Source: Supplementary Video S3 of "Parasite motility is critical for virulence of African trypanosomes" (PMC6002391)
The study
Trypanosoma brucei is a single-celled blood parasite with one flagellum. The authors alter LC1, a subunit of the outer arm dynein motors of the flagellum, and examine how the parasites move and how they infect mice.

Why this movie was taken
Most motility work uses cultured cells, so the authors filmed parasites in undiluted whole blood taken directly from infected BALB/c mice, heparinized and loaded into a pre-warmed chamber within 15 min of collection. By the text, this movie shows the double knock-in (DKI) mutant, in which both LC1 copies are replaced by an HA-tagged K203A/R210A version; the caption itself gives no genotype, and how this movie differs from Video S2 is not stated. Bright objects are parasites expressing mCherry; the densely packed red blood cells are not labelled. Single-panel widefield fluorescence; the methods give 30 frames per second and a 20x objective. No clock or scale bar is visible in the frames supplied.

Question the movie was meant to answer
How do LC1 mutant parasites behave in whole blood, in cell position, shape and flagellar activity?

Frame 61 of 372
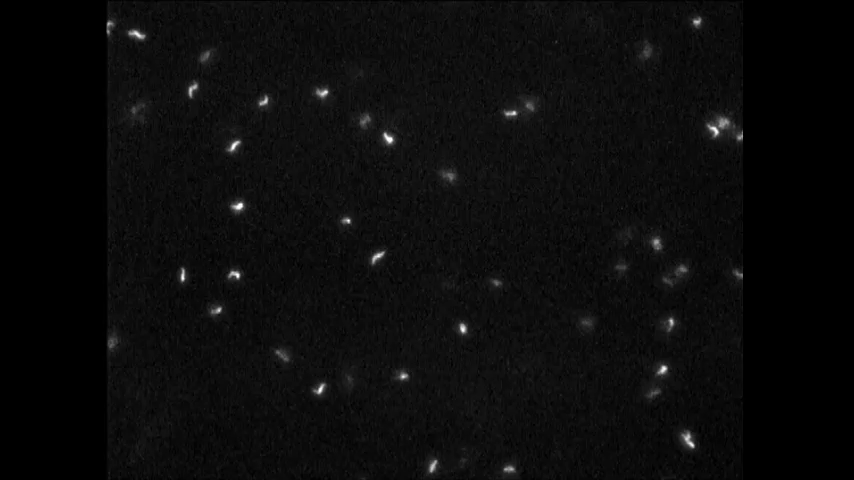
The parasites here are bloodstream-form *Trypanosoma brucei*, each a slender cell whose single flagellum runs attached along the body toward the anterior end. Outer arm dyneins slide neighbouring axonemal doublets against each other. In other work, bends normally start at the flagellar tip and travel toward the base, pulling the cell forward tip-first, while reversed beats reorient it. Because the flagellum is tethered to the flexible microtubule corset, each bend also deforms the body, so the mCherry outline, probably cytoplasmic, is an indirect readout of beating. LC1 is thought to help regulate the outer arm motor; the K203A/R210A substitution tests whether parasites, here by the text the DKI mutant, can still beat and travel among crowded red cells, which both obstruct them and offer surfaces to push against.

About forty parasites are scattered mostly singly through the unlabelled red cells, at several depths, since some are sharp and others blurred. In the close-up they hold different shapes: one nearly straight, one arched, others sigmoid or kinked, some compact, either folded or seen end-on. The bodies are therefore flexible and not locked in one posture, but a single frame cannot separate active beating from static curvature, or swimming from staying in place.

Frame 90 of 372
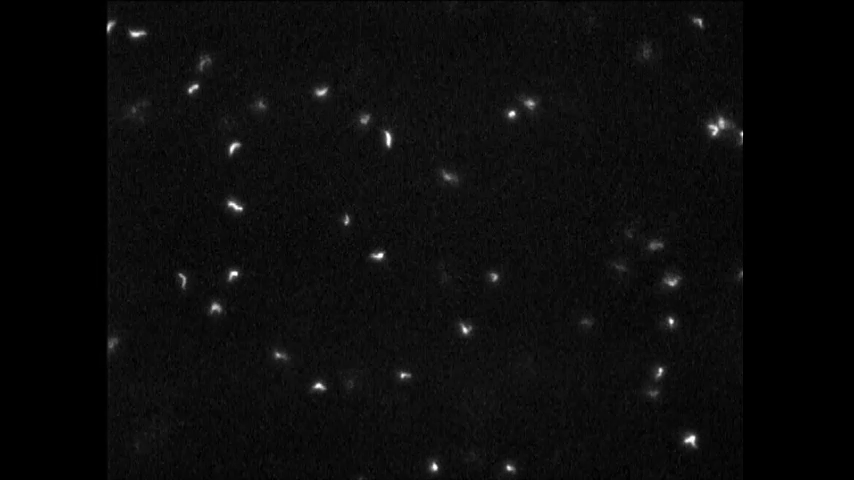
The parasites are actively bending, which settles the question left open by the single frame: the mutant flagella still drive body deformation. Over roughly one second (at 30 frames per second), one compact cell opens into a crescent, a straight one becomes hooked, another unfolds into a sigmoid, and a short rod shrinks to a bright spot, probably by turning end-on. Neighbours change independently while the field shows no common drift, so blood flow is a poor explanation; dynein-driven doublet sliding, passed to the body through the attached flagellum, is the likely cause.

Yet nearly every cell remains within about a body length of where it began. Bending is therefore yielding little net travel, perhaps because forward waves are poorly sustained or red cells confine the parasites, though one second is too short to rule out slow swimming. One cell blurs, probably changing depth. Two faint patches join into a curved outline, then compact: either one parasite folding or two overlapping.

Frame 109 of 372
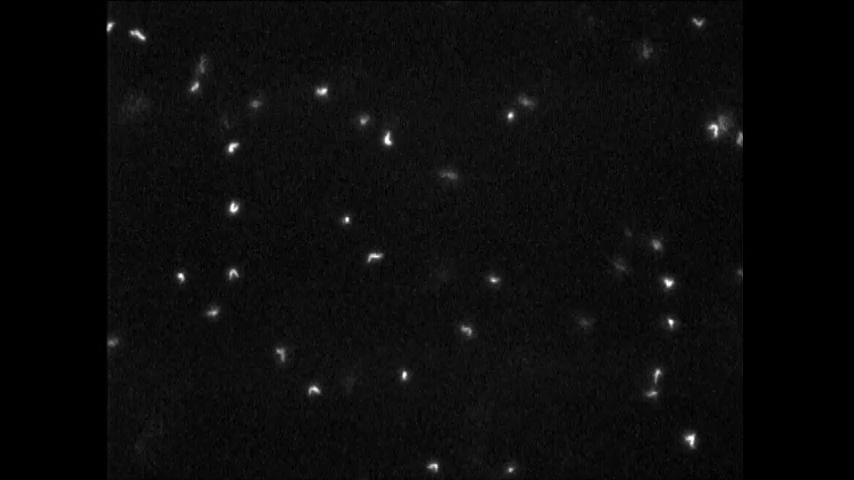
The parasites keep folding and unfolding, nearly all of them in place. Over about 0.6 s, one wavy cell held its shape, then folded through an L into a tight U in about 0.1 s. A hooked neighbour closed into an arch and kept it for roughly the last 0.4 s, while a third cell went from compact to rod, hook, sigmoid, rod and arch with little change of place. Most cells have shifted only a small fraction of a body length over about 1.6 s. One blurred cell is an exception: it has crept over half a body length toward a sharper neighbour.

Dynein force therefore still bends these bodies, but in most cells it is not being turned into steady progress. At this scale viscosity dominates, so a bend that is simply undone returns the cell to where it started; net swimming needs a wave travelling one way. Weak, short-lived tip-to-base waves are a plausible cause in the mutant, with red-cell crowding as an alternative. Individual beats cannot be resolved: forward-swimming wild-type parasites beat at about 18 Hz [PMC3499580], too fast for 30 frames per second, so the held arch may hide faster, smaller waves.

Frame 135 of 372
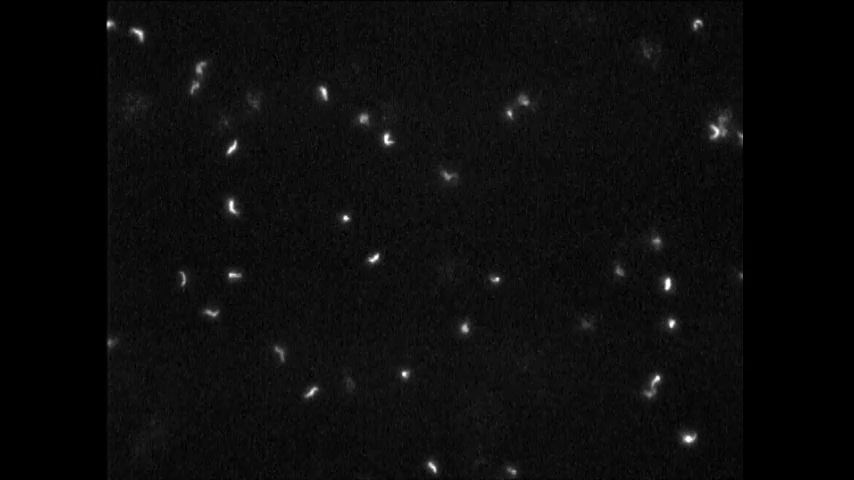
The parasites keep cycling between bent and straighter shapes, and over this 0.9 s some return to forms they have just left. The tight U opens into a rod within about 0.1 s, stays roughly straight, then bends into an L. The neighbour that had held an arch flattens, arches again and flattens once more, so its pause was not a rigid lock. Such back-and-forth bending would largely cancel its own thrust, although a curved body rolling about its axis could look similar. One cell swings its long axis from nearly across to steep while staying put, so flagellar force probably turns it without carrying it along.

Most cells have still barely shifted after about 2.5 s, yet a few creep persistently. The blurred cell has now come about 0.8 of a body length toward its neighbour and is brightening as it comes, probably by entering the focal plane. A bright cell has closed a similar distance on a dimmer one. In other work, LC1 knockdown in T. brucei biases the flagellum toward base-to-tip beating and reverse swimming [PMC9536576]; I cannot tell which end leads here, so the direction of this slow travel is unreadable. Crowding by red cells may contribute, although in another study wild-type parasites in infected mouse blood nearly all swam persistently [PMC3499580].

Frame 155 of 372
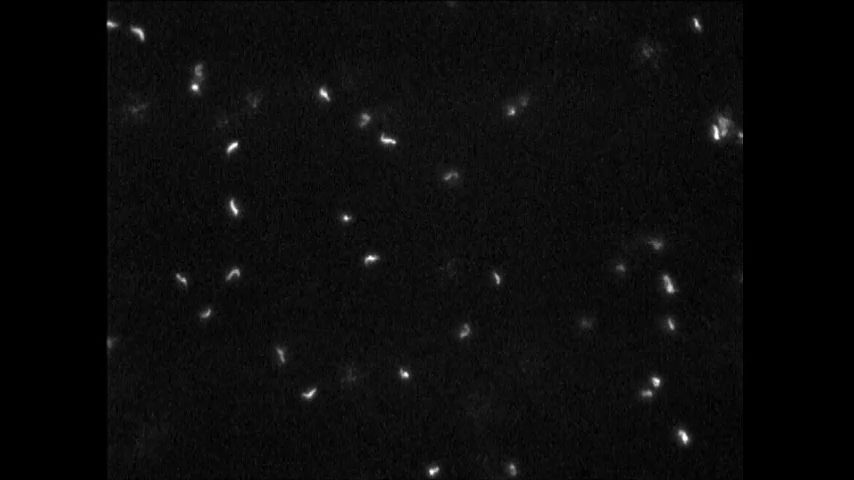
The parasites are still beating, mostly without advancing, and at least one cell now shows what may be a bend travelling along its body. Over about 0.3 s this cell bent one way, passed through a sigmoid, then arched the opposite way. A sigmoid between opposite curvatures would fit a moving wave, with the two ends out of step. It would equally fit a gently helical body rolling about its long axis, which in other work accompanies forward swimming [PMC3499580]. The projected outline cannot separate these, and several beats could fit within the sequence.

Bending can also be quick: a nearly straight parasite kinked sharply and reopened within roughly 0.2 s, while a neighbour kept an arch for about 0.4 s before it widened. After some 3 s nearly all cells are within a body length of their start, though the creeping cell has now covered about one. The mutant motors evidently generate force; the shortfall probably lies in sustaining or coordinating propulsive waves, or in confinement by red cells.

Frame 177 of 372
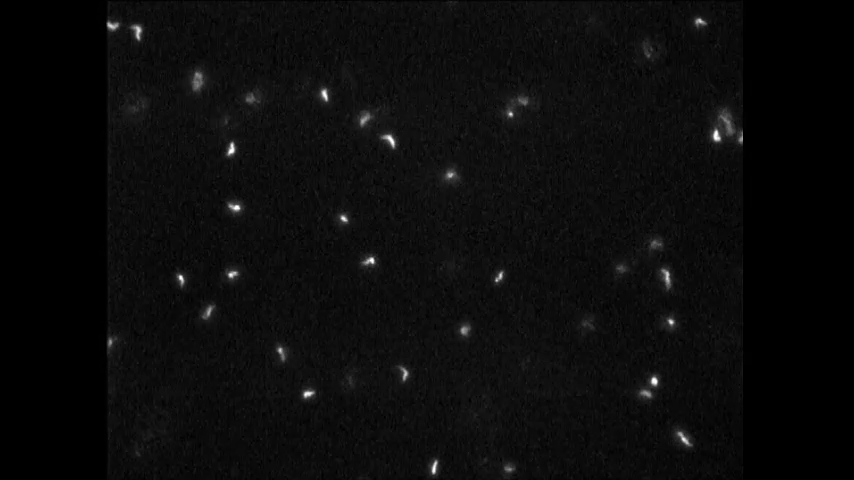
Most parasites spend this 0.7 s bending and turning on the spot, which looks more like tumbling than swimming. One cell goes from a steep, gently curved rod through a C and an L to lie nearly crosswise without leaving its place. Uneven or alternating bends along the flagellum probably produce such torque without sustained thrust, although out-of-plane rotation could mimic part of the turn. A neighbour hooks, straightens, bends and straightens again within about 0.4 s, a largely self-cancelling cycle. Another passes from arch to sigmoid to rod, again fitting either a travelling wave or a roll. Pauses also end: an arch tightens, then flattens.

The creeping cell meanwhile reaches its neighbour. Having covered about 1.4 body lengths in 4 s, it overlaps it, and the two become one long, lobed outline. Slow directed travel is therefore possible in this blood, even if rare.

Nearly all other cells remain within a body length. Wild-type bloodstream forms also tumble, and no control is shown here, so this movie alone cannot assign the generally poor progress to LC1 instead of red-cell confinement.

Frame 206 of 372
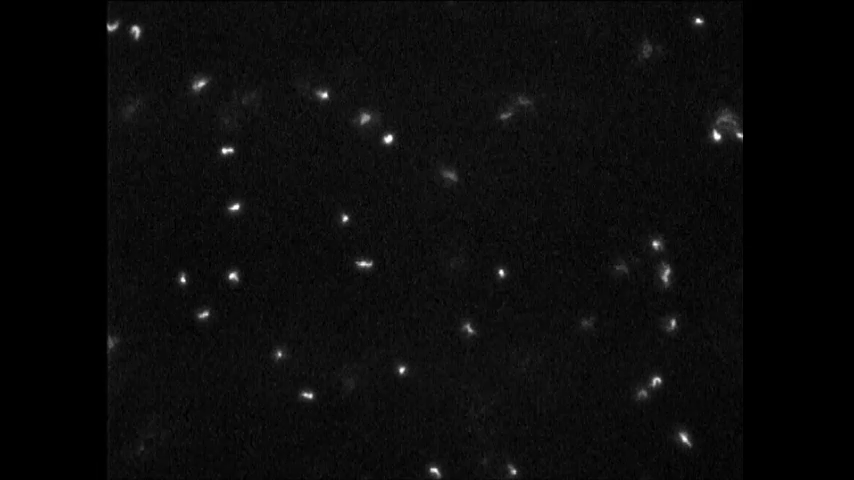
The parasites are still beating hard, and the fullest curvature reversal yet comes from one cell. Over about 0.6 s it goes from an inverted U through a sigmoid to an upright U, then flattens. This again fits a bend moving along the flagellum, or a curved body rolling over. The cell is not stationary: little by little it has moved about a body length from its starting place over nearly 5 s, so some of its beating is probably propulsive, though weakly.

Several others shorten into bright, compact spots. A hooked cell arches, contracts within about 0.5 s and stays mostly compact, opening briefly once; a second crescent also becomes a spot and remains so for over half a second. They have probably folded tightly or turned end-on, stacking their mCherry in a smaller projected area, so compactness need not mean a stopped flagellum. The two cells that had met now show as one bright body with a haze around it, probably because one lies above the other.

Most of the remaining parasites are still within half a body length of where they began.

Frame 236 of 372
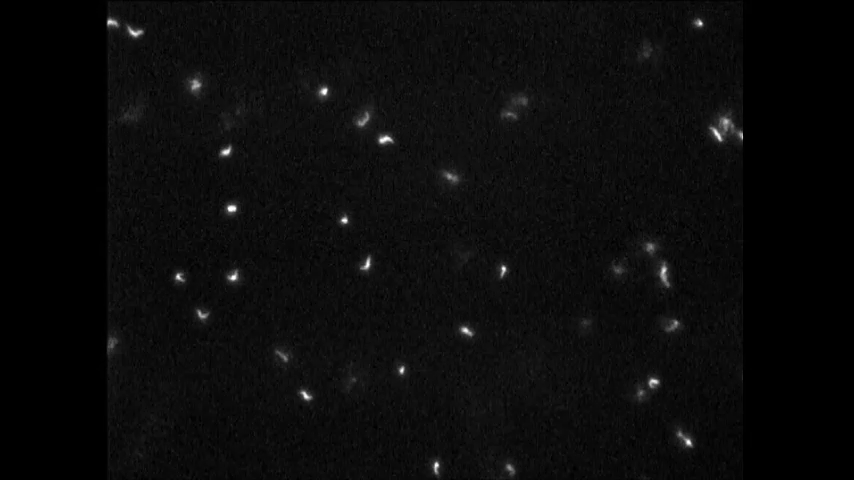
The mutant parasites keep reversing their curvature while mostly gaining little ground. Over about a second, one cell goes from a wavy rod to an arch, through a sigmoid to the opposite curve, and ends as a steep hook, having also swung its axis in place. A neighbour flips from a shallow cup to an arch within about 0.2 s, holds the arch for some 0.3 s, then straightens and flips back. Travelling bends and body rolling both fit these reversals; if waves are involved, they are probably brief or alternate in direction, or red cells absorb the thrust. Wave direction is still unreadable.

A compact cell reopens into a hook within roughly 0.2 s, supporting the view that compactness reflects folding or end-on orientation and not a stopped flagellum. Two others stay compact almost throughout, so their beating cannot be judged. One bright, lobed object stretches into two bodies lying nearly tip to tip, longer together than a single parasite. It is probably two overlapping cells, or possibly a late dividing pair.

After nearly 6 s most cells are still within half a body length, while a few slow movers have reached about one.

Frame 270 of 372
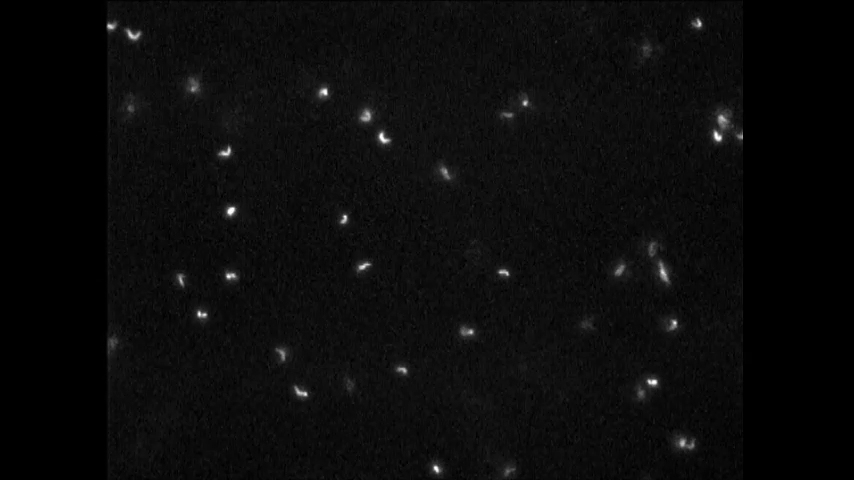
The mutant parasites are completing whole bending cycles, so the flagella keep changing the bend direction of the body. Over about 1.1 s one cell goes from a hook to a wavy rod, arches the opposite way, passes through a sigmoid and hooks again. The sigmoid may be a travelling bend or a rolling body, and faster beats may be missed. Another cell holds an L for roughly 0.4 s, then relaxes into a sigmoid whose axis lies much flatter, so it has turned with little displacement.

One persistently compact parasite shifts its short axis from crosswise to steep and then oblique, which suggests that it is still active, probably folded or nearly end-on. A smaller compact cell extends into a rod, then hooks. A blurred parasite sharpens into a rod, probably through a small change in depth or tilt.

One crescent-shaped cell starts to travel again: after about 3 s with little progress it is now more than a body length from its start. Most of the others remain within half a body length after about 7 s. Sustained swimming is therefore rare but not absent; LC1-related miscoordination and red-cell confinement both remain possible.

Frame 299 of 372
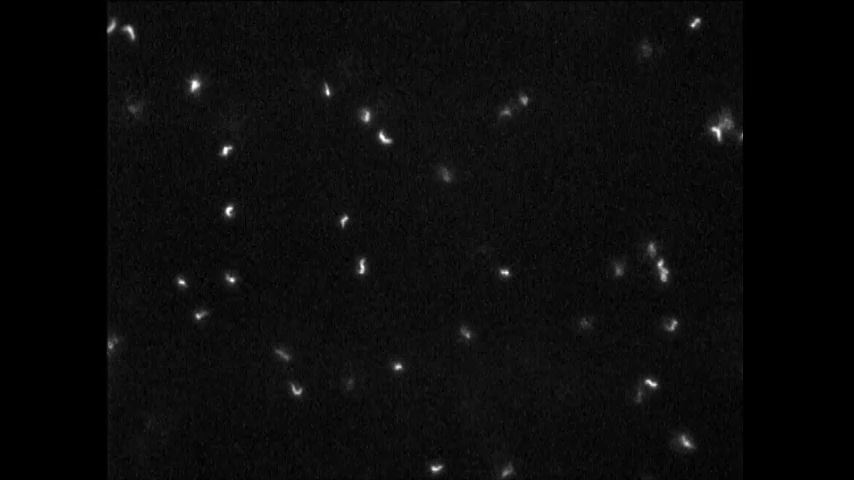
The mutant flagella keep bending the bodies in several directions, and the persistently compact parasite now shows that it was active all along. It bends briefly into a short hook, closes into a tight spot for about 0.3 s, lengthens over the next 0.3 s and then opens abruptly into a C. This supports the earlier reading of folding or end-on orientation over a stopped flagellum. Another compact cell extends into a thin rod, shortens and extends again without leaving its place, probably tilting or folding repeatedly.

Bend reversals differ in pace. One hook becomes an arch within about 0.2 s, straightens, buckles steeply and returns to a shallow arch, all within about half a second. A second cell holds a cup for about 0.3 s, straightens, then arches the other way. A third swings from oblique to nearly upright, passing through a hook and a J to a sigmoid, so it turns almost without travelling.

The travelling crescent is now about one and a half body lengths from its start, and two others have moved a little over one. Most remain within half a body length after about 8 s. Whether poor wave coordination or red-cell confinement limits progress in the majority remains unresolved.

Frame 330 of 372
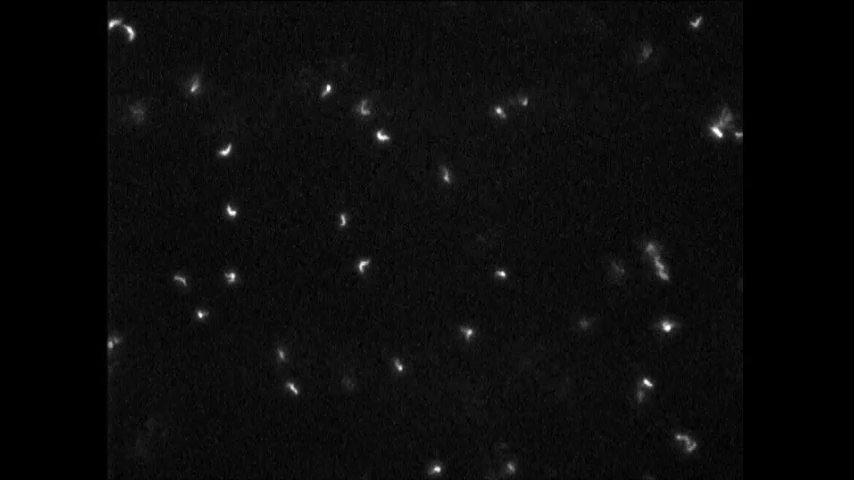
The mutant flagella keep powering reversals of body curvature, while most cells still make almost no headway. Over about 1 s one parasite goes from an arch to a rod, then through a shallow sigmoid to a cup, and a second goes from a cup through a wavy form to an arch. Both sequences again fit bends moving along the flagellum or a curved body rolling over. Bending can still be fast, since a steep rod folds into a tight hook within about 0.2 s, then takes longer to straighten and hook again. Another cell's L opens into a rod and re-forms, a cycle that would largely cancel its thrust.

Two neighbours at the field edge lie apart with a clear gap, bending separately, and only in the last few tenths of a second swing almost tip to tip as one arc. They are therefore probably separate parasites meeting, and not daughters still joined.

After about 9 s most cells remain within half a body length. The travelling crescent continues, and two cells that had hardly moved before are beginning to shift, in different directions, which uniform blood flow would not explain. Force generation persists while net propulsion stays poor in the majority; LC1 and red-cell effects remain inseparable here.

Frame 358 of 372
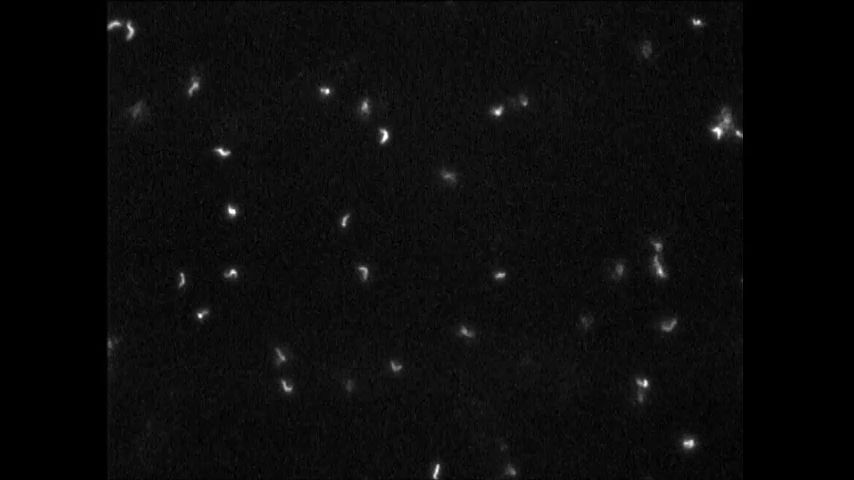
The mutant flagella are still folding and turning the parasites at full pace, with little travel in most. One cell goes from a cup to a rod to a hook over about 0.6 s, closes into a tight U within roughly 0.15 s, and opens into a sigmoid just as fast, so tight bends can form and relax quickly. Another hook shortens to a compact form and reopens curved the opposite way; this could be a bend reversal or the body rolling over, which a projected outline cannot separate. A steep, blurred rod turns nearly crosswise within about 0.3 s and holds that for some 0.4 s before blurring further, probably a tumble.

Compaction goes both ways: one long cell shrinks to a bright spot while another spot extends into a rod, consistent with folding or tilting and not a lasting shape defect. The tip-to-tip pair parts again after about half a second of contact and bends independently, as expected of neighbours.

Travel continues in a minority. The crescent-shaped cell has speeded up to roughly a third of a body length per second and is now about two body lengths from its start. Motor force persists in all the cells whose shape can be read; why so few convert it into progress remains unresolved.

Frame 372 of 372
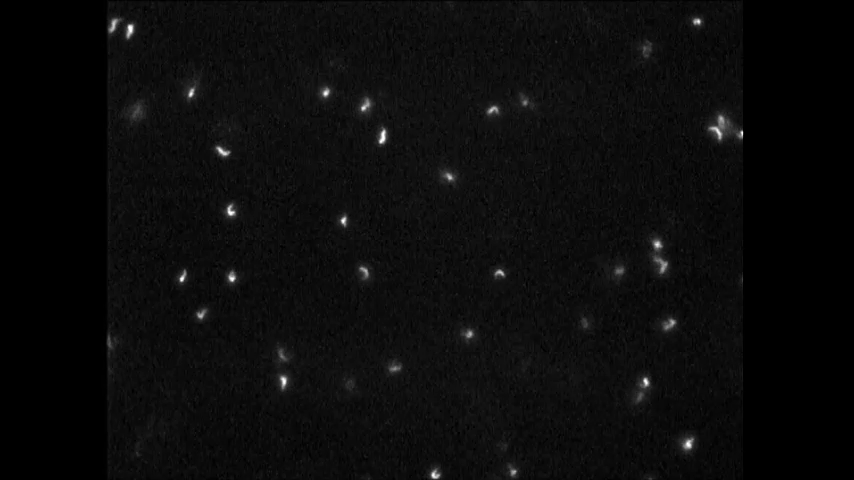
The mutant parasites are still beating at the end, with no sign that the motors are running down. Over about 0.5 s a wavy cell arches, then reverses into a cup within roughly 0.2 s. Two short cells bend into arches without moving off, one opening from a compact spot. A long rod shortens, then buckles through a sigmoid into a sharp kink, so more than one bend can occupy a body at once, as expected if bends travel along the flagellum.

The two neighbours that had met tip to tip now swing into two steep, separate rods, bending on their own, which further favours separate parasites over joined daughters.

After about 10 s the typical cell lies only about a quarter of a body length from where it began. About five of the forty or so have moved more than one body length, and one has moved a little over two. The movie thus shows vigorous bending and turning with poor net travel in most cells and slow, intermittent creeping in a few, consistent with impaired wave coordination in the LC1 mutant. Without a control here, red-cell confinement cannot be excluded.

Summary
Trypanosoma brucei* swims by bending a flagellum attached along its body: dynein motors slide axonemal doublets, and the flexible cell body follows each bend. Here mCherry outlines parasites, by the text the LC1 double knock-in mutant, among unlabelled red cells. Between frames 61 and 372, about 10.4 s at 30 frames per second, they kept hooking, arching, folding and reopening, some within 0.1–0.2 s. Some reversed curvature through a sigmoid (from frame 141, clearly by 155), which suggests either bends travelling along the body or a curved body rolling over. Compact cells later reopened, so compactness did not mean a stopped flagellum. The typical parasite ended about a quarter of a body length from its start. About five of roughly forty moved more than one body length, and one a little over two. Dynein force therefore persisted to the end, while net travel was poor in most cells and slow and intermittent in a few.

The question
The movie answers this partly. Position: most parasites stay near their starting place throughout, with a few creeping slowly. Shape: each cell switches among rods, hooks, arches, sigmoids and compact forms, so no single posture is fixed; an outline loses half its likeness to itself in about 0.1 s. Flagellar activity: bending continues throughout, but the flagellum is not resolved, and the roughly 18 Hz beat of forward-swimming wild-type cells [PMC3499580] is too fast for this frame rate, so beat frequency and wave direction cannot be read. This looks like active beating with weak propulsion. In another study, about 90% of wild-type parasites in infected mouse blood swam persistently, at about 30 µm/s [PMC3499580], so red-cell crowding alone need not stop them. Yet the companion Video S2, whose genotype is not stated, shows similar in-place bending and little travel. The movie therefore cannot assign the poor progress to LC1: it has no control, its caption gives no genotype, and the blood preparation may confine the cells.

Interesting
First, net travel varies and comes in bouts. One crescent-shaped cell near a dimmer neighbour moved nearly a body length by frame 155, almost paused until about frame 250, then covered over a body length more by the end. Others started or stopped at different times. Many movers shift the same way, but the median cell does not, so uniform flow is a poor explanation; occasional directional waves, local gaps or jostling by red cells could all contribute. Confidence is high for displacement, low for cause. Track cells alongside passive beads and labelled red cells.

Second, parasites meet and stay close. A blurred cell crept about 1.4 body lengths to overlap its neighbour by frame 177, and a bright cell closed on a dimmer one by frame 135. One lobed object made Y and X outlines and opened into two bodies tip to tip around frame 229, while a cluster at the field edge stayed together throughout. Chance meeting, adhesion, shared confinement or, for the lobed object, delayed daughter separation could explain these. Confidence is low. Stain nuclei, kinetoplasts and membranes, and compare genotypes.

Third, one parasite that was sharp at frame 61 blurred within the first second and was only a faint patch by frame 135, while the creeping cell sharpened as it moved, so depth probably changes. In-plane tracking may then underestimate swimming. Confidence is moderate. Fast volumetric imaging would test it.

